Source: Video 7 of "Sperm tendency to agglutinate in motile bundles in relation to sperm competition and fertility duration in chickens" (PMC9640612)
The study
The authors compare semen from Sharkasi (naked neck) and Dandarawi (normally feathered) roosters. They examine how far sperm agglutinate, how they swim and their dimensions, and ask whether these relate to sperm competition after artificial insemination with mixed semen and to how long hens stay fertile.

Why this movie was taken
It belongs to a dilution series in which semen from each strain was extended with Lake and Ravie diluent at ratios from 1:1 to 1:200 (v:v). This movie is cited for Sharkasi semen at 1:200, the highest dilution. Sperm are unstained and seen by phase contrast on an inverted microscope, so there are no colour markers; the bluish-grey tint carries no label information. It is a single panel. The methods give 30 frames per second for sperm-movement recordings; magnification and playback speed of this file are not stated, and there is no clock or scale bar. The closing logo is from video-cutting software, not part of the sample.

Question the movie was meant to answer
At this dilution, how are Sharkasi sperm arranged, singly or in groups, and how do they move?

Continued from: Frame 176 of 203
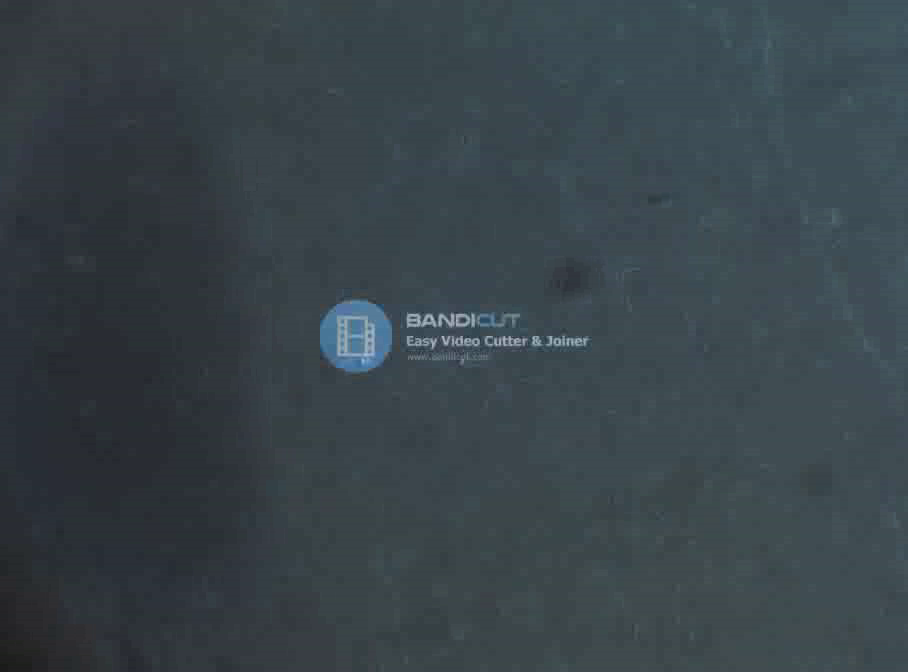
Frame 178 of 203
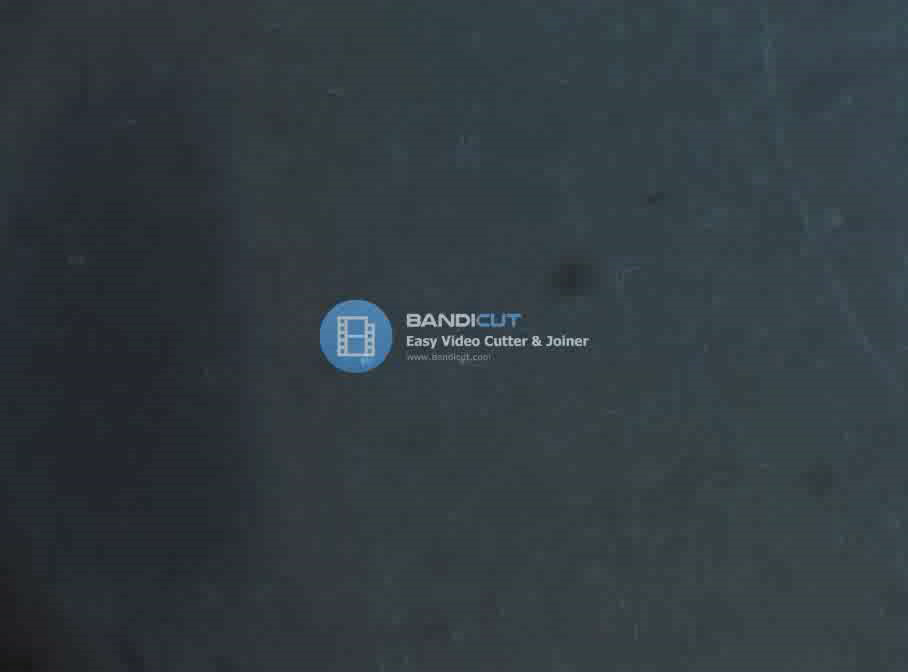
No sperm behaviour is recorded over these two frames, because the same still goes on fading. The stretch of the main bundle before the round cell that vanishes and returns is compression detail being refreshed in a held picture, so it tells us nothing about whether the sperm there stayed joined. Beating of single sperm cannot be judged.

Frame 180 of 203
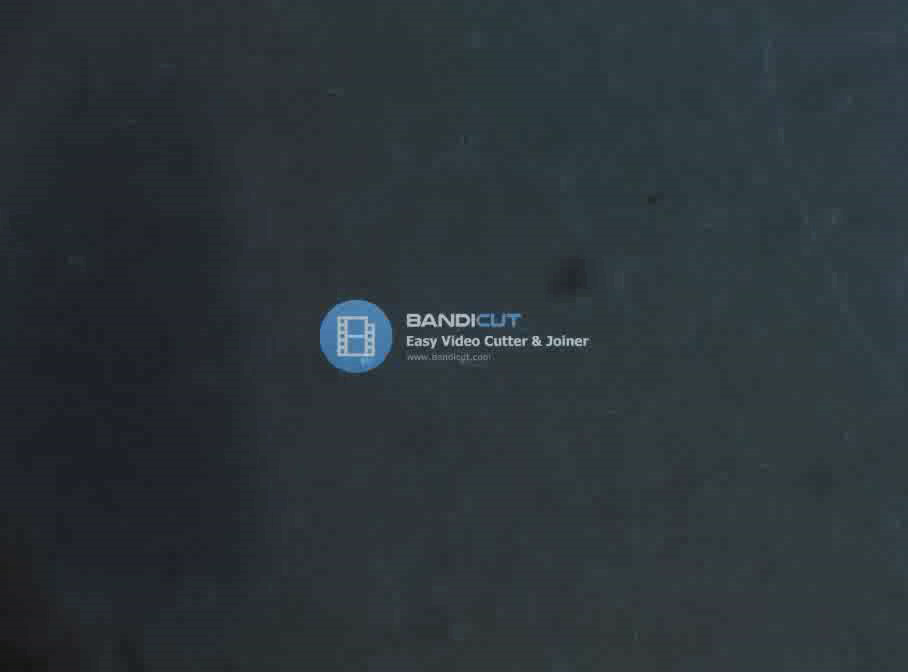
No sperm behaviour is recorded over these two frames, because the same still goes on fading. The main bundle survives only as faint pieces on its old course, and the sperm cluster is nearly lost; both losses are contrast alone. The question of what holds the strands together still rests on the frames before the still.

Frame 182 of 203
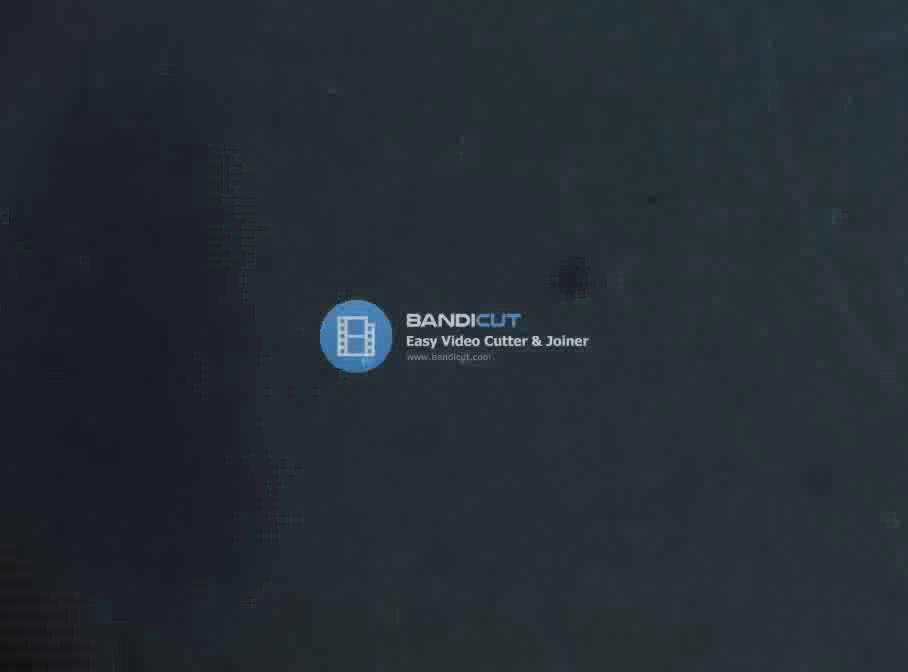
No sperm behaviour is recorded over these two frames, because the same still goes on fading. A stretch of the main bundle beyond the round cell becomes briefly easier to see again, which in a held picture is compression and not sperm realigning. Nothing here bears on beating, dispersal or adhesion.

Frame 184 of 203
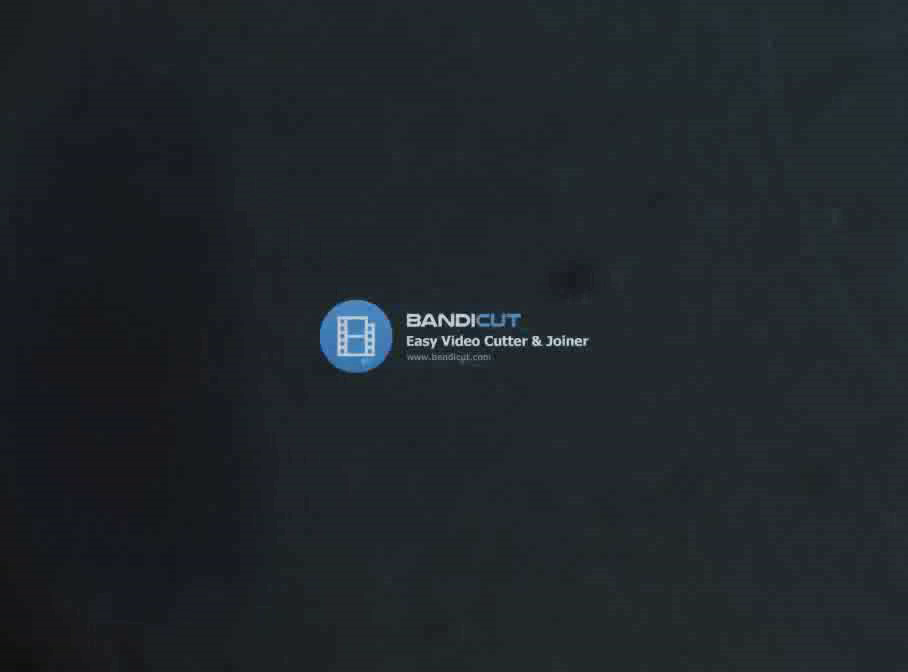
No sperm behaviour is recorded over these two frames, because the same still goes on fading. The main bundle can hardly be traced and single sperm cannot be resolved, which reflects lost contrast alone. Nothing here bears on beating, dispersal or what holds the strands together.

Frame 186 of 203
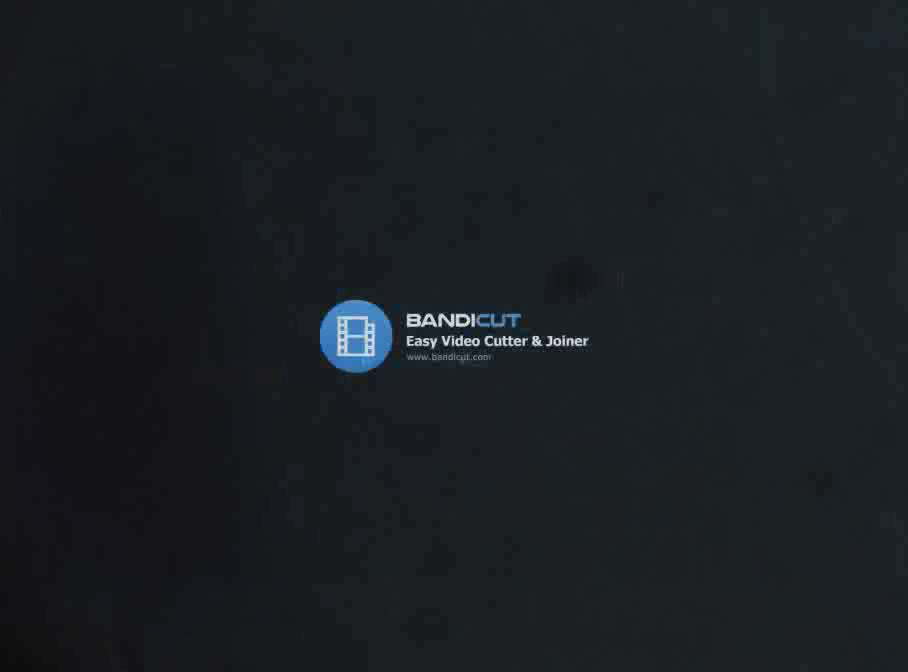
No sperm behaviour is recorded over these two frames, because the same still goes on fading. Faint traces still lie on the main bundle's old course, but a held picture would show them there whether or not the sperm stayed joined, so they add nothing about cohesion, flagellar beating or dispersal.

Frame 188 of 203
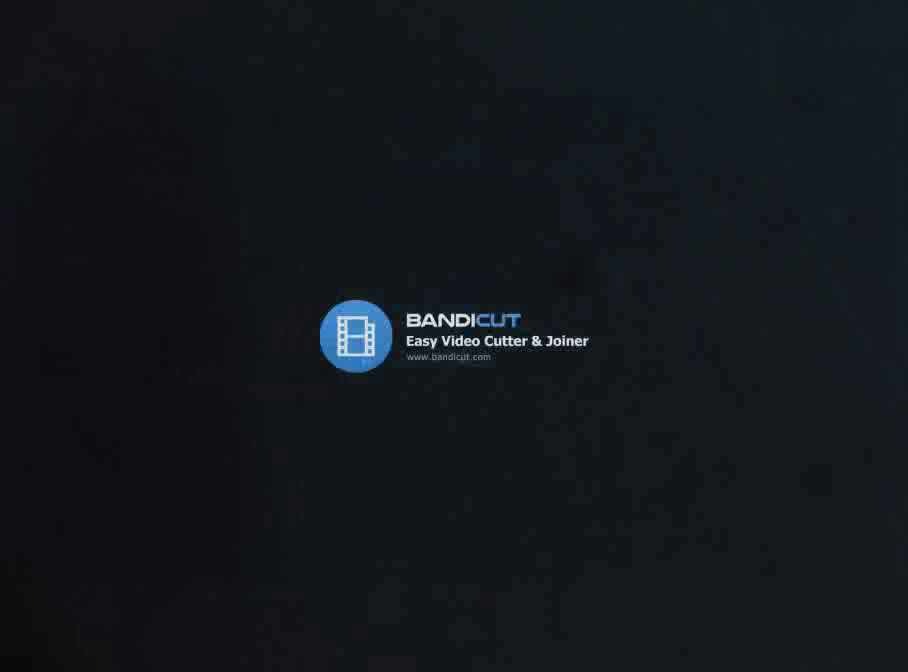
No sperm behaviour is recorded over these two frames, because the same still is now almost black. The main bundle and the sperm cluster sink into compression noise as contrast runs out, which does not indicate sperm detaching or swimming away.

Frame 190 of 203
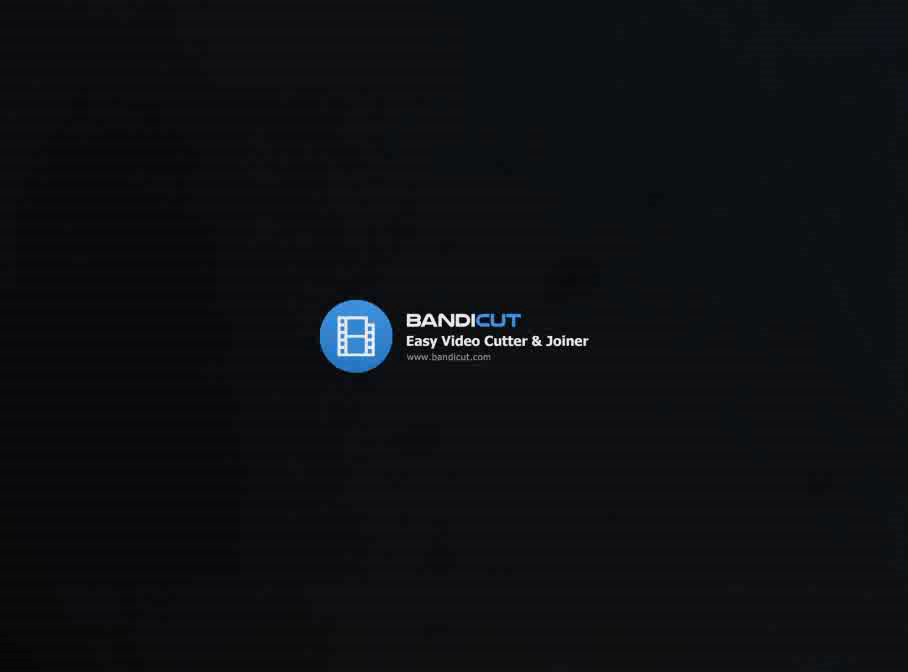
No sperm behaviour is recorded over these two frames, because the same still is almost black. A faint pale patch where the sperm cluster lay shows at frame 189 and is gone by frame 190; in a held picture this is compression and cannot show that its cells were joined. The dark blur still visible belongs to the optics, so its fixed place says nothing about the sample.

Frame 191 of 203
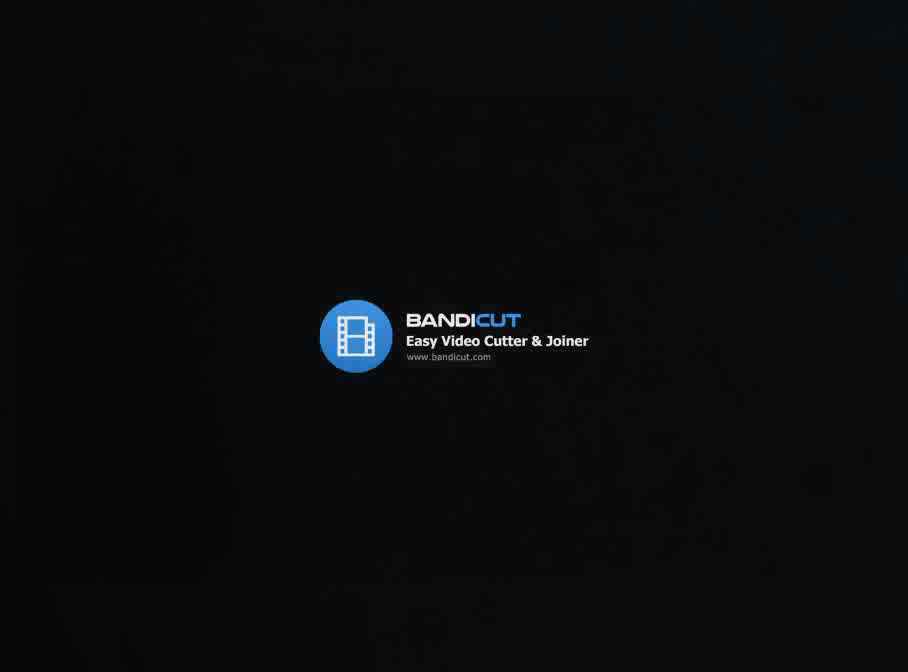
The sperm can no longer be seen, and this single-frame step only completes the fade of a still, so it shows nothing of their behaviour. The faint blocks that remain trace no cell or strand.

The biological reading stays with the frames up to 153: at 1:200, single flexing sperm coexist with flexible strands that bend, fork, tighten and join end to end. The main bundle lengthens at its ends but does not travel as a whole. The binding is probably adhesive, but its material is not visible here.

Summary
Fowl sperm are driven by flagellar bending, and here many beat while linked into flexible strands. Times assume 30 frames per second. At frame 1, separate curved profiles coexist with wavy, branching strands. By frame 25 (0.8 s) single profiles flex and turn, and the strand beside a stationary round cell has straightened and then swung off that cell. By frame 49 (1.6 s) it is a thicker bundle aligned with filaments ahead. Its splayed tip then advances nearly one round-cell diameter by frame 73 (2.4 s) and joins those filaments by about frame 89 (3.0 s), while the stretch beside the cell thins. The bundle carries a side branch from about frame 105 to 121 (3.5 to 4.0 s), then bows sideways and extends at its far half by frame 145 (4.8 s) without visibly breaking. The middle arch bows onto a neighbouring sperm, then draws straight by about frame 109 (3.6 s). Another strand aligns by frame 107, comes loose from its cluster, and turns wavy and taut again by frame 150. Adhesion combined with unequal flagellar thrust probably explains this. Live footage ends at frame 153 (5.1 s); the rest is a fading still.

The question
The movie answers this partly. Sharkasi sperm at 1:200 occur both singly and in groups: many separate curved cells lie among long strands, bundles and small clusters (frames 1, 49 and 121). Single sperm mostly flex and turn: over 0.8 s most of the profiles that could be followed stay within about a third of a round-cell diameter, a few shift about one diameter, and some barely move. Grouped sperm bend, straighten, fork, shift sideways and join end to end (frames 25 to 153). The main bundle extends at its ends, but does not swim off as a unit. Strands lasting over 4 s suggest that crowding alone does not hold them together. Earlier work on Sharkasi semen also describes motile thread-like bundles coated with a dense substance, slower than single sperm [PMC9338266]. The movie does not give the fraction agglutinated, a calibrated speed or the binding material. Without other dilutions or Dandarawi sperm it shows neither a dilution effect nor a strain difference.

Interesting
1. The bundle's splayed tip advances and splices onto the strand ahead (frames 53 to 89) while the stretch behind it thins. Sperm at the front may pull others forward, as reported for free heads leading Sharkasi bundles [PMC9338266]. I am confident of the advance, but only moderately of sliding along the strand. Sparse labelling of heads and following single labelled cells within a bundle would test it.

2. Sperm strands alternate between wavy and straight (frames 13 to 25, 97 to 109, and 135 to 150). Beating cells may pull against one another along an elastic link. I am confident of the shape change but not of its cause. Immobilising the sperm reversibly, or staining for mucins and extracellular DNA and then digesting each, would separate flagellar force from a passive thread.

3. One strand ends at a bright particle that moves more than one round-cell diameter with it (frames 121 to 147) and then part of the way back, while another particle stays fixed. The strand seems to tow this debris instead of being anchored by it. Confidence is moderate, from one case. Adding inert beads and tracking those held by strands would test this and give the pulling force.

